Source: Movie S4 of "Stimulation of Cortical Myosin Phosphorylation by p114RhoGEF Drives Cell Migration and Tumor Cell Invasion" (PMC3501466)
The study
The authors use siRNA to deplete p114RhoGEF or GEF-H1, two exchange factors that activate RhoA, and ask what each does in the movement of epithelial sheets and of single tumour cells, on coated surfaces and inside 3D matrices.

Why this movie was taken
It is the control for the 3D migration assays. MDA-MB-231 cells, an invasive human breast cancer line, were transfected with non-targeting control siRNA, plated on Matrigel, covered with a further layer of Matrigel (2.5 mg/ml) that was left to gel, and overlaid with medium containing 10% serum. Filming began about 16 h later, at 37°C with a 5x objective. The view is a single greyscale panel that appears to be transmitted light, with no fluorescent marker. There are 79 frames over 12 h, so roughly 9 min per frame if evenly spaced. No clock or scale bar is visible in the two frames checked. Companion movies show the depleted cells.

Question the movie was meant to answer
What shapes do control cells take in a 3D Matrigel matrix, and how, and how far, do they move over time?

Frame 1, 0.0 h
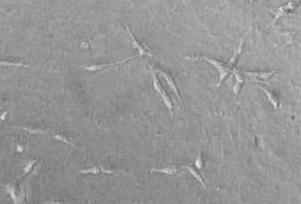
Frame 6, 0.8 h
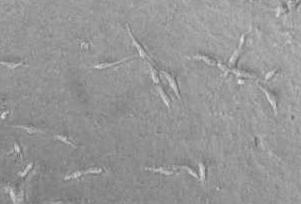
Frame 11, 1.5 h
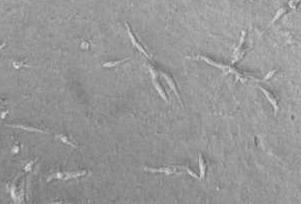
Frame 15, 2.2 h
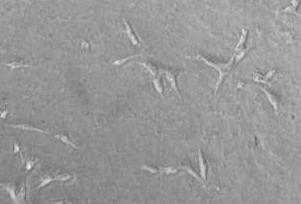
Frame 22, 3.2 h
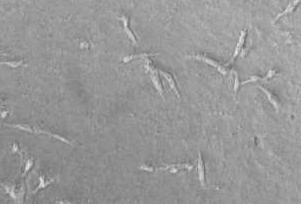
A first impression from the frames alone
The late 'one-way' migrant retraces the early spindle's path and ends near where that spindle started. Seen: from 0 to 3.2 h the isolated spindle travels into the corner cluster. A process reaches back along the same line at about 4.3-5.4 h and withdraws. From about 7.2 h a cell leaves the cluster along nearly that line, and by 12.0 h it lies close to the spindle's starting position. The notes treat these as two separate directed journeys. Together they look like a round trip, or a second cell using the first cell's path. Established: cells with active proteases can leave micro-tracks that later cells follow with less resistance. Inference: the sustained, straight return may reflect a path opened hours earlier, so persistence here would be partly a property of the gel. Same cell or different cell is unresolved, because bodies overlap in the corner at 3.2-7 h.

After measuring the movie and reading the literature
A cancer cell returns along an earlier path
In one case seen in three gel movies, a breast cancer cell left a cluster and travelled back along almost exactly the line by which one or two cells had entered hours before; it may be one of those cells or a daughter, and what keeps it on that line was not tested.

What could not be tested comes first: neither the identity of the returning cell nor any mark in the gel can be settled here, because there is no label, one focal plane and no image of the gel before the first passage.

What is seen is one round trip, in one of three 3D movies. In the control movie an elongated body crosses open gel into the lower-left corner over about 3 h. From about frame 47 a body leaves the corner, and by frame 79 it lies 1.6 px from where the first one began. The return path is on average 1.6 px from the inward path; 3 of 360 rotations about its exit point do as well, or 3 of 61 within 30 degrees. Of the late swath, 87% lies on the early one. The retrace is not exact: fine bends do not match, and the cell rides up to 4.5 px off the line with a forked front before taking the branch along the old line.

The traveller is not a simple single spindle. It often looks like two bodies in tandem and separates into two at frames 25-27. Both draw into the corner, two are seen at frames 47-48, and one leaves. A member of that pair, or a daughter, is therefore the likelier returner, at about 65%. Against this, bodies merge at frames 38-46 beside other cells, and the area argument fails for frames 18-25.

Other support is weaker than it first looked. One arm in the control movie and one in the p114RhoGEF movie withdraw and re-extend on their lines. But they belong to grouped cells, the control line still carried a thin process in between, and the p114RhoGEF arm returned 3-4 px to the side. Nothing of that size was noted in the GEF-H1 movie. Another control mover did not come back. Cells were not all counted, so no rate or treatment difference is claimed.

The proposed protease-cut channel is unsupported. The vacated gel shows no trace where a thin tail is detectable, and the paper found only a modest effect of an MMP inhibitor on distance in Matrigel. An invisible channel, deposited matrix, a pre-existing seam, or plain reversal remain.

The passages read and Fig 5 do not report reversals or path reuse. Return over a visited path is already established on printed lines, with far stronger tests (PMC8257581). What is left is a single, well-measured example in Matrigel, and a reminder that accumulated distance hides round trips.

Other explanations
WHO RETURNS. Unrelated corner cell: about 35%. FOR: merging at frames 38-46, no label. AGAINST: two-body continuity.
WHY THE SAME LINE (not exclusive, all untested):
1) Protease-opened micro-track, the reader's idea: about 10-15%. FOR: tight overlap; the forked front ends on the old line. AGAINST: no visible trace in the vacated gel at frames 38-46 (on-line profile within about 0.4 grey levels; a thin tail gives 3-5, a leading process about 15); GM6001 had only a modest effect on distance in Matrigel in the paper (Fig 5E), although that does not test path reuse. A channel below detection is not excluded.
2) Deposited matrix or other footprint: about 25%. FOR: precedent PMC8257581. AGAINST: no direct test.
3) Pre-existing seam, fibre or layer interface: about 25%. FOR: would guide both trips. AGAINST: nothing visible; the gel before first passage was never filmed.
4) Polarity reversal of a bipolar cell, or chance shared direction, with no cue: about 35%. FOR: n=1, the case was picked because it overlaps, and a cell leaving a corner has limited exits. AGAINST: 3 of 61 angles within +/-30 degrees match as well.
5) Paths at different depth: not excluded by one focal plane.

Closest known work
Nearest, opened: PMC8257581. MDCK, Caco2 and some RPE1 cells oscillate on printed lines, and MDCK also on 2D show effects of footprints; cells are biased toward visited ground. Same: return over a visited path. Differs: hundreds of cells with conditioning tests, printed substrates, not MDA-MB-231 in Matrigel. Left as new: one example in Matrigel without a printed line, cause untested.
PMC4872764, passages opened: MDA-MB-231 can divide while elongated in 3D collagen (>25% of cells) and cells leave microtracks. Supports one reading of the split; path reuse not seen in the passages read.
PMC10729874, passages opened: MDA-MB-231 in moulded collagen microtracks; memory of confinement, not reuse of a cell-made path.
PMC10431708 and PMC9091308, abstracts only: trails left by fibroblasts or breast cells aid migration.
Back-and-forth HT1080 movement in 3D and microtrack reuse are recalled, not retrieved.

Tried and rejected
1) Visible trace in the control gel: none.
2) Pale line beside the p114RhoGEF arm: about 8-10 px away and present from the start, so not a track.
3) Global re-entry enrichment: control 1.39-1.54, p114RhoGEF 1.70-1.75, GEF-H1 1.00-1.23. Not used: processes of stationary cells, texture and one field per condition; GEF-H1 at the longest gap shows no enrichment.
4) Fine-bend match: weak, r=0.19.
5) Two arm returns as independent repeats: downgraded. Both arms belong to cells in groups; the control arm (ridge rms 0.63 px) had a thin process on that line in between, so the line was not fully vacated; the p114RhoGEF arm returned about 3-4 px to the side. They were picked after seeing re-entry hot spots, and other large hot spots (for example 444 and 401 px in p114RhoGEF, 212 px in control) were not examined one by one.
6) Movers without return exist: the left spindle near y 145 in the main movie withdraws and leaves most of its ground unre-entered (a check map).

